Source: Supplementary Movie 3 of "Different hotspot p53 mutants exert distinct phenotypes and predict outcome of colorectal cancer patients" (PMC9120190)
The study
The authors compare two common p53 missense mutants, R273H and R175H, in human colorectal cancer cell lines. SW480 cells whose own TP53 genes had been knocked out by CRISPR/Cas9 were stably transduced with one mutant or the other, and compared with the knockout parent for gene expression and cell behaviour.

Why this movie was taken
It is one of three matching time-lapse movies (knockout, R175H, R273H); this one shows the R273H cells, as labelled. Cells were plated in plastic-bottom dishes and filmed in oblique contrast transmitted light. No fluorescence is shown, so grey levels report cell outline and relief, not a marker. Single panel. The red arrows are overlays added by the authors to point out particular cells. The methods give one image per hour for 24 h; the file has more distinct frames than that, so the interval between frames is uncertain. The printed clock reads zero in both the first and last frames, so it cannot be used for timing. Scale bar 50 µm.

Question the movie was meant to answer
What happens to the shape of SW480 cells carrying p53 R273H over the hours after plating, for comparison with the other two lines?

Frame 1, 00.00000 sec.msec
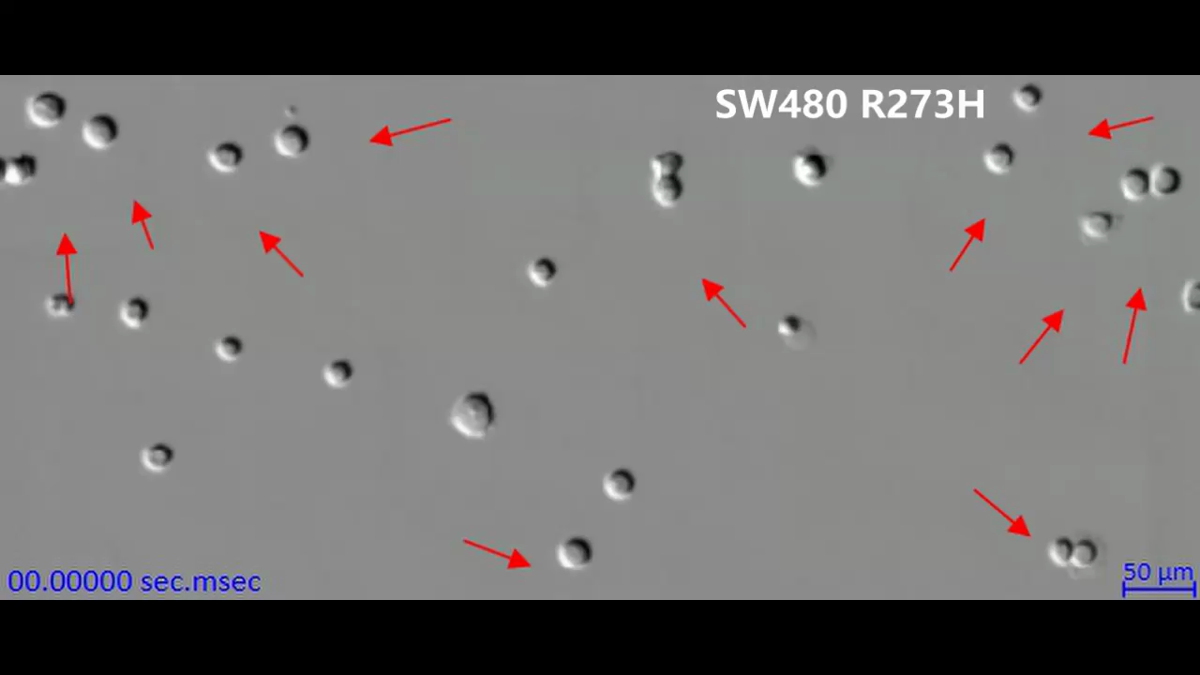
These SW480 colorectal cancer cells have just been plated and have barely begun to adhere: nearly all are still compact spheres about 20 to 30 µm across, sitting singly or in pairs. Their steep relief in oblique contrast fits a tall, rounded body held in by cortical actomyosin tension, as expected after cells are detached for plating. A few may be starting to spread: a faint, thin skirt edges the touching pair near the scale bar and the cell below the upper-right pair, and the large central cell, over 30 µm wide, already has softer relief. One small cell right of centre carries a clear balloon on one side only, which looks more like a large membrane bleb than a skirt. I see no long protrusions. The pairs could be recent daughters or cells that settled together; one frame cannot tell.

In adherent cells generally, integrins bind matrix adsorbed to the plastic, actin polymerisation pushes out lamellae, and contractility and microtubules then set whether the cell stays round, flattens or elongates. p53 would act upstream of this, through gene expression. R273H removes a DNA-contacting arginine but largely preserves the protein's fold, whereas R175H disrupts the fold, so the two could affect shape differently. Because the endogenous TP53 was knocked out, comparison with the parent can isolate the mutant's contribution.

The eleven arrows point toward nearby cells or small groups that, by the authors' legend, spread during the experiment; their tips stop short of the cells. They are therefore a chosen subset, and the large central cell is not among them.

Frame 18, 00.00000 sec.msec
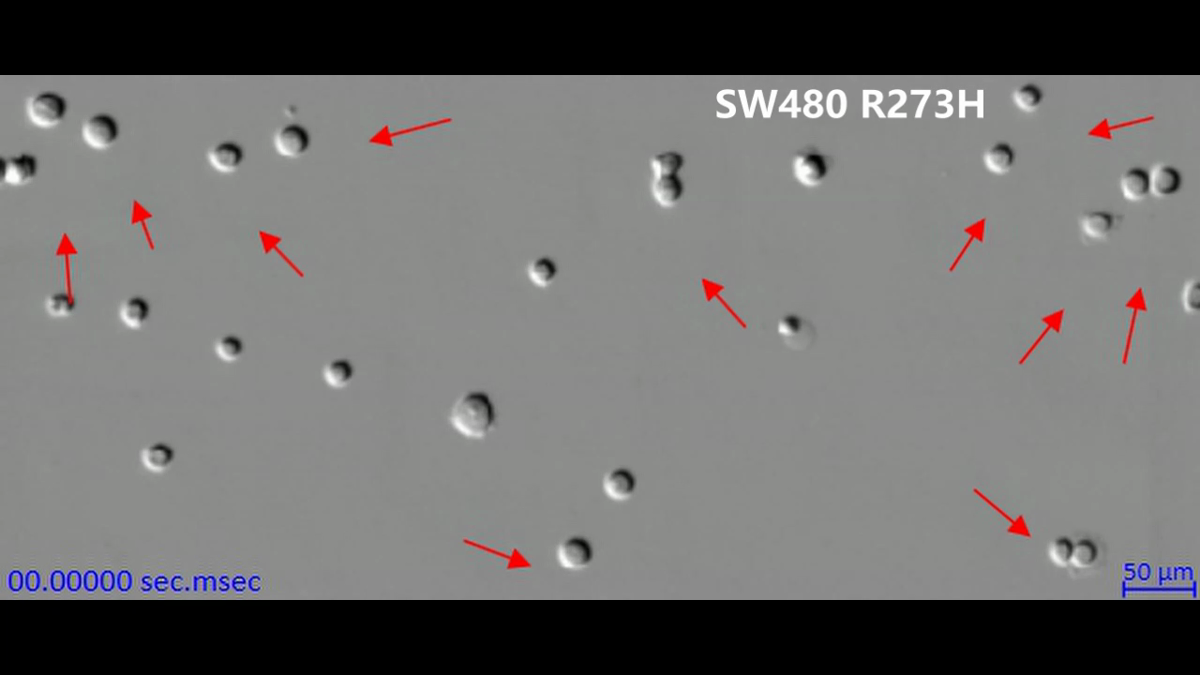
The cells did not visibly change: every sphere, touching pair and faint skirt keeps its outline and position, including the flatter cell below the upper-right pair, with its small peripheral projection. No cell spreads, divides, moves or detaches here.

This is weak evidence that the R273H cells are resisting spreading. In adherent cells generally, lamellae and blebs fluctuate over minutes, and loosely settled cells tend to drift, so such complete stillness across an hour would be surprising. With the printed clock still at zero, the movie is probably holding its opening image, or very little real time has passed. The adhesion state is therefore the one already described, with rounded bodies and at most a few early skirts. No spreading rate or delay can be attributed to the mutant from this interval.

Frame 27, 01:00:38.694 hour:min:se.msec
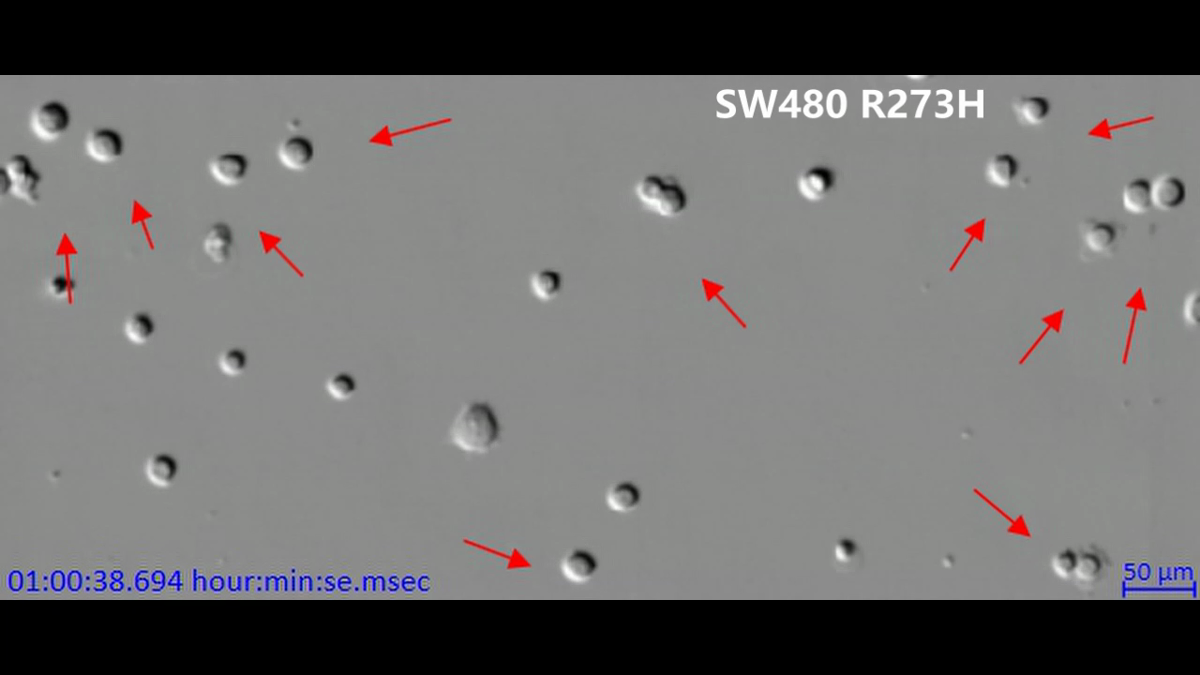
In the first clocked hour, most R273H cells become anchored without yet spreading. The spheres keep nearly the same positions relative to one another, so their small common displacement is stage drift, and most keep their steep, rounded relief. A few begin to deform: the cluster at the left edge puts out an irregular projection, the large central cell has softer relief, as if flattening, and the lower-right pair has a rougher skirt. This fits early actin-driven protrusion where integrin contacts have formed, though blebbing could look similar.

Attachment is still uneven. The upper central pair swings around its lower cell, suggesting that the cells hold each other while one is weakly attached. A low-relief, irregular cell appears near the upper-left group, probably settling from suspension.

The small ballooned cell right of centre has gone, as a loosely held, perhaps dying cell would. The hour-long clock step supports the held-opening explanation, but without the other lines nothing here is specific to R273H.

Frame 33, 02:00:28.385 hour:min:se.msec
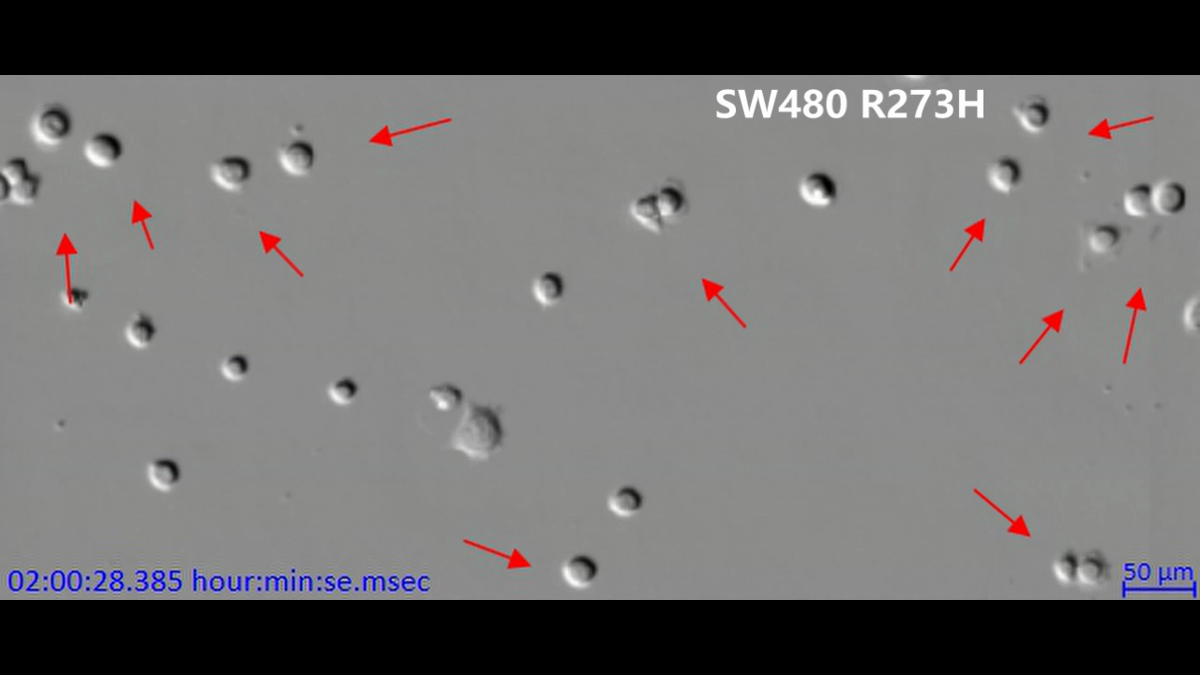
A minority of the R273H cells now begin to spread while most stay round, so adhesion is maturing unevenly. In the upper central pair, the left cell flattens into a triangle with a pointed, thin edge on the substrate, while its partner remains a tall sphere. The large central cell also turns angular as a thin margin extends at its base, supporting the flattening suggested earlier. Corners like these probably form where integrin contacts hold against actomyosin tension as actin pushes the edge outward. The cell below the upper-right pair may be extending a faint skirt too.

The left-edge cluster has lost its irregular projection, so that was more likely a transient bleb or cell rearrangement than stable spreading. The low-relief cell in the upper-left group and a small sphere near the lower-right pair are gone, probably detached. A small cell now touches the large one; because that cell has not shrunk, settling fits better than division. No cell is clearly elongated yet.

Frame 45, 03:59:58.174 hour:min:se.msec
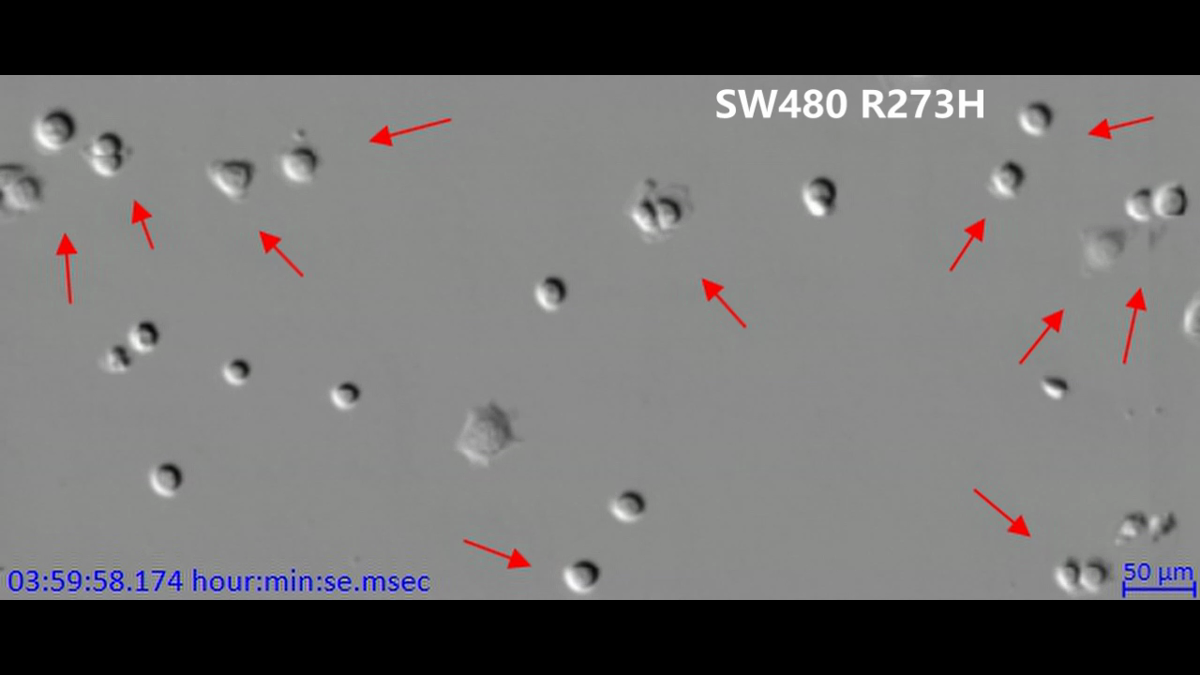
Over these two hours, a growing minority of R273H cells convert early contacts into real spreading. The large central cell and the one below the upper-right pair widen and lose relief, consistent with actin-driven lamellae gaining adhesions and pulling the cell body flat. The left-edge cluster loses most of its relief in the first hour and then broadens, and an upper-left cell becomes triangular. The flat cells are broad and many-cornered, without an elongated axis; most others stay spherical.

One upper-left sphere is single at three hours but a pair of smaller, similar cells by four, which fits division, though cytokinesis itself was missed. Fine processes beside the pair could be retraction fibres.

The upper central pair now looks like two rounded bodies beside a ruffled margin, so the triangular shape noted earlier was not stable spreading. The small cell touching the large one has gone, supporting loose settling. Other small irregular bodies appear, shift or vanish, probably unattached or dying cells.

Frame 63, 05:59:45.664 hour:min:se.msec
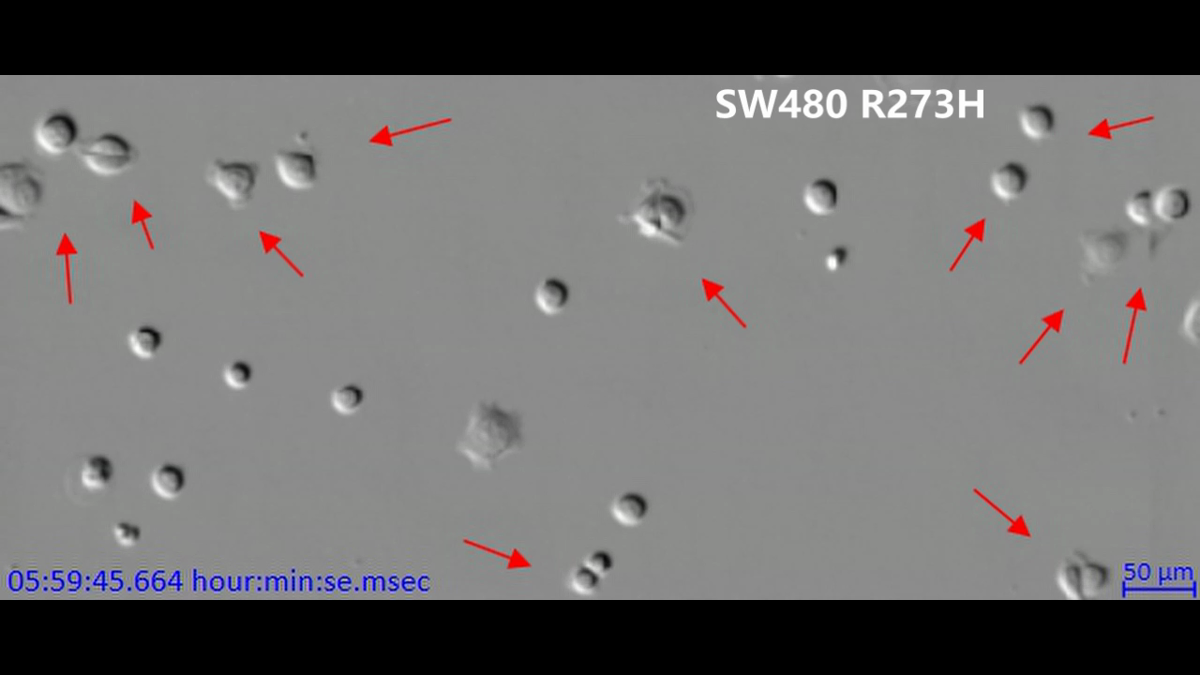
R273H cells now combine division with continued spreading, while most isolated cells stay round. The sphere near the bottom becomes two smaller, similar cells by five hours, which fits division. They remain rounded and reorient by six hours, probably while cortical tension is still high and adhesions are being rebuilt. The earlier upper-left pair is further along: by five hours it is broadening, and by six it forms one flattened oval split by a straight seam, with thin tapered ends. This supports its division and suggests the daughters press together, perhaps through cadherin contacts, as they re-spread outward. The oval is therefore not one elongated cell.

The left-edge cluster broadens, the lower-right pair loses relief and gains an irregular margin, and the upper central pair extends spiky, ruffled edges. The central cell is already flat and mostly reshapes its border, so its spreading has slowed. Small irregular bodies still shift or vanish, as unattached cells or fragments would.

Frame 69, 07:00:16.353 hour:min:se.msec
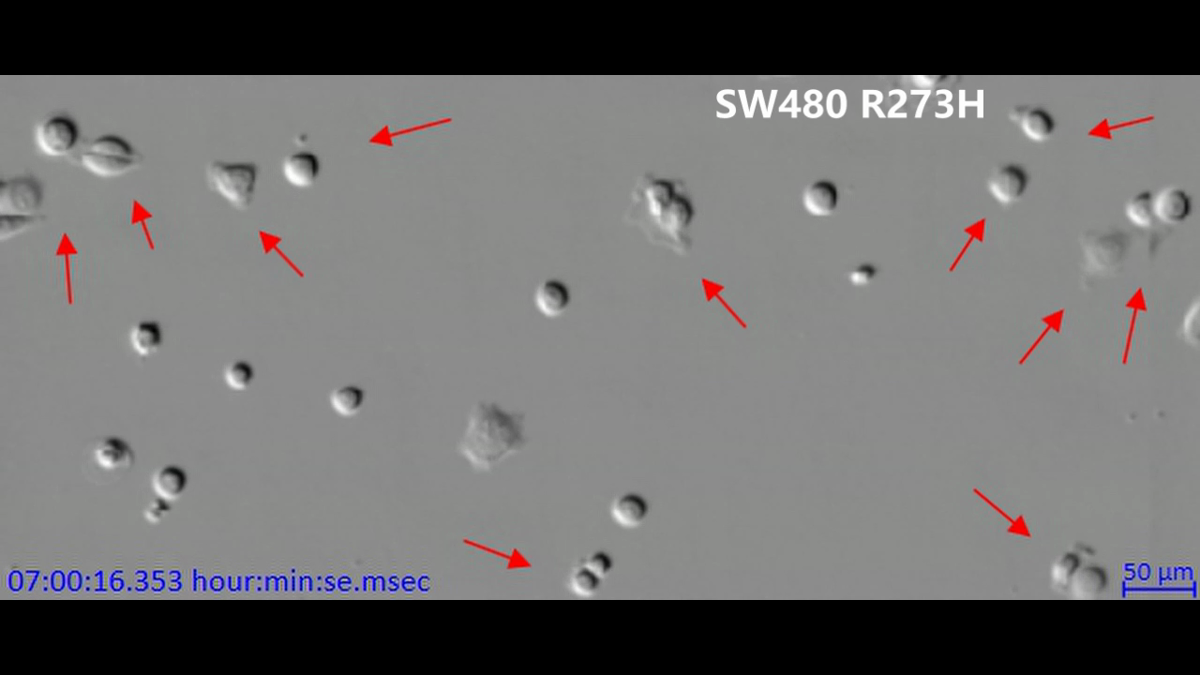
Between six and seven hours, the R273H cells that already had footholds change shape while most isolated spheres do not, so the population is diverging. The upper-left cell replaces its knobbly outline with a sharp-cornered triangle, and the upper central pair widens its ruffled margin around two still-rounded bodies. At the left edge, a narrow cell tapers to a point along its flatter neighbour. The seamed oval also draws out a longer tip, perhaps the first polarisation of a daughter; these are the nearest to elongated shapes so far.

Spreading remains reversible. The sphere beside the triangular cell loses its pointed base and rounds up, through adhesion loss or possibly mitotic entry. In the lower-right pair only one cell retreats: it pulls its lengthened body into a compact mass, while its partner becomes broader and lower, so the two diverge. The bottom daughters remain round and the central cell barely changes.

One lower-left cell moves with a faint, balloon-like halo, probably a large membrane bleb on a weakly attached, perhaps dying cell rather than a lamella.

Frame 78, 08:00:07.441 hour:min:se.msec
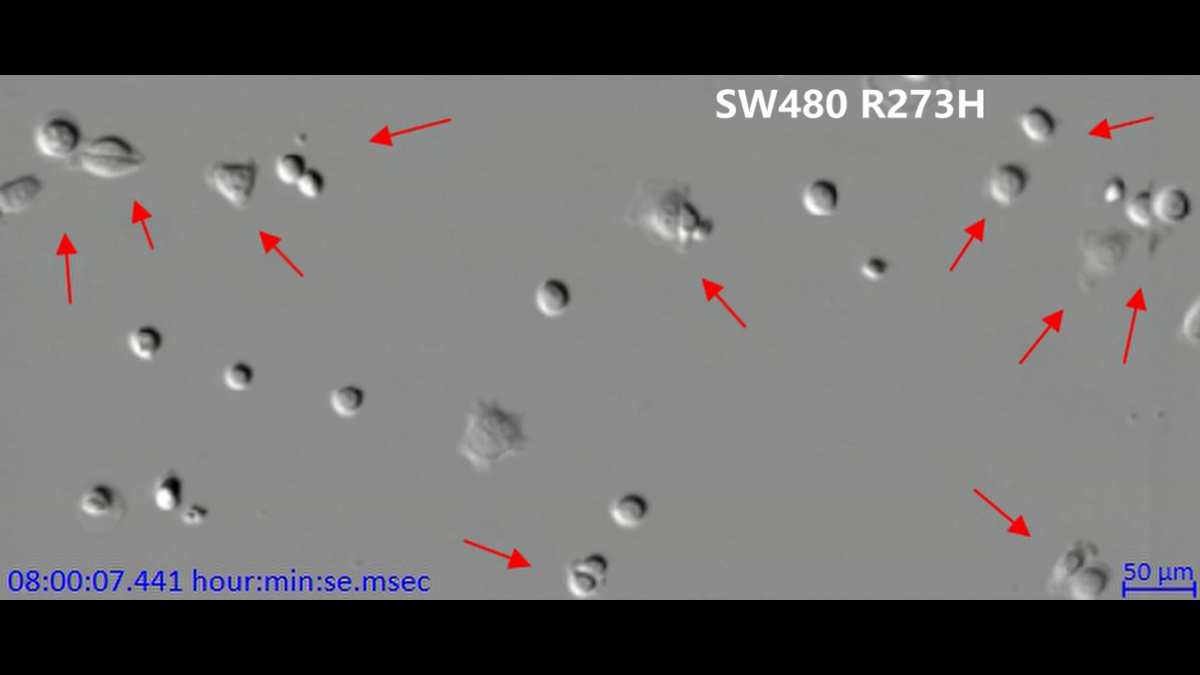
The sphere beside the triangular R273H cell has divided: it is now two touching, smaller spheres. This favours mitotic entry over adhesion loss for its earlier rounding, so that retraction was probably preparation for division rather than failed spreading. The daughters are still steep and round, as expected before they rebuild adhesions. The older bottom daughters now press together more broadly with less distinct outlines, perhaps starting the re-spreading seen in the seamed oval, which keeps its tapered tip.

The upper central pair reorganises: one body flattens into the margin while small, knobbly bodies gather at its side, through blebbing or partial detachment. At the left edge, the tapered cell is no longer visible and its neighbour is a compact oval; whether the former retracted or left the field is unclear, so its elongation cannot be called stable.

The haloed lower-left cell shifts again, fitting weak attachment. Its neighbour, a plain sphere until now, becomes oblong, narrower and very steep, which could be mitotic elongation or a loosely held cell tipping. The central flat cell and most isolated spheres hold their shapes.

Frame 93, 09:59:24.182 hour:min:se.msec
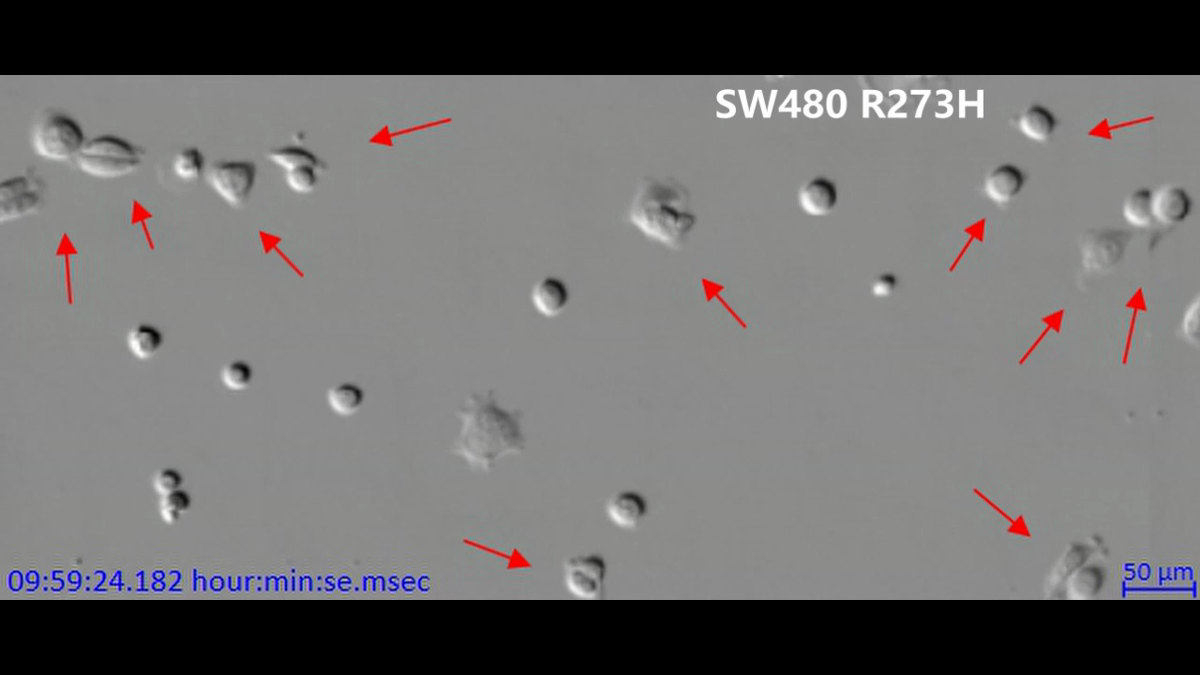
The newly divided R273H cells rebuild adhesion quickly but unequally. Of the upper-left daughters, one presses flat against its sister by nine hours and by ten has drawn out into a thin, wing-like body with pointed ends, while the sister stays round. The bottom daughters also gain a thin, angular margin. Both resemble the earlier seamed oval, so re-spreading after division is becoming a recurrent source of tapered shapes here. Meanwhile the large round neighbour of that oval broadens and loses relief, and the retracted cell of the lower-right pair flattens again into a thin, ridged sheet beside its taller partner. Most isolated spheres still do not spread.

The central flat cell sharpens its margin into spikes with concave edges between them, probably fixed adhesions resisting actomyosin tension. In the upper central group, the knobbly bodies now lie within a broader, compact outline, favouring blebbing or rearrangement over the detachment I suggested.

The haloed lower-left cell disappears between nine and ten hours, just as a small haloed cell appears beside the triangular one; if they are the same cell, it had floated free. Its oblong neighbour is by nine hours two touching spheres, each about 18 µm across against 25 µm for the single cell before. The sizes fit division into equal halves, so a cell that never spread has probably divided.

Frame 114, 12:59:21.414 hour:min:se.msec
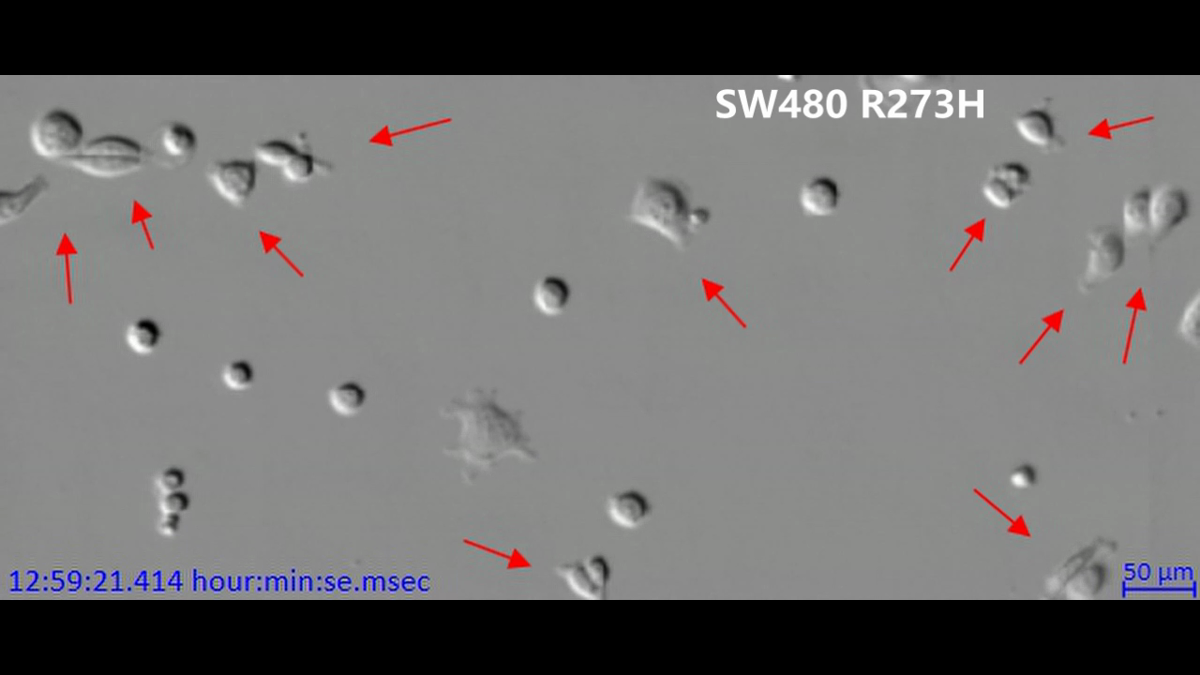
R273H cells with firm footholds now start to polarise, replacing broad or rounded outlines with tapered ones. The left-edge cell contracts into a compact body by eleven hours, then draws out into a narrow wedge that persists to thirteen, the most sustained elongation so far outside a daughter pair. The upper-right pair and the cell below it become teardrop-shaped or oblong, and the topmost cell there gains a point. Probably protrusion is becoming confined to one side while contractility narrows the rest. The central flat cell does the opposite: it pushes out several arms at once and covers about a quarter more substrate in three hours.

The sphere beside the topmost cell divides by eleven hours; its daughters reattach as a lobed cluster, likely blebbing before re-spreading. The winged upper-left daughter lengthens and grows thin end processes while its sister stays round, and the bottom pair extends a point.

The upper central group resolves into one flat, spiky cell with a small sphere at its side, so partial detachment, which I had discounted, is plausible again. The haloed cell jumps away from the triangular one, confirming weak attachment. Most isolated spheres remain round.

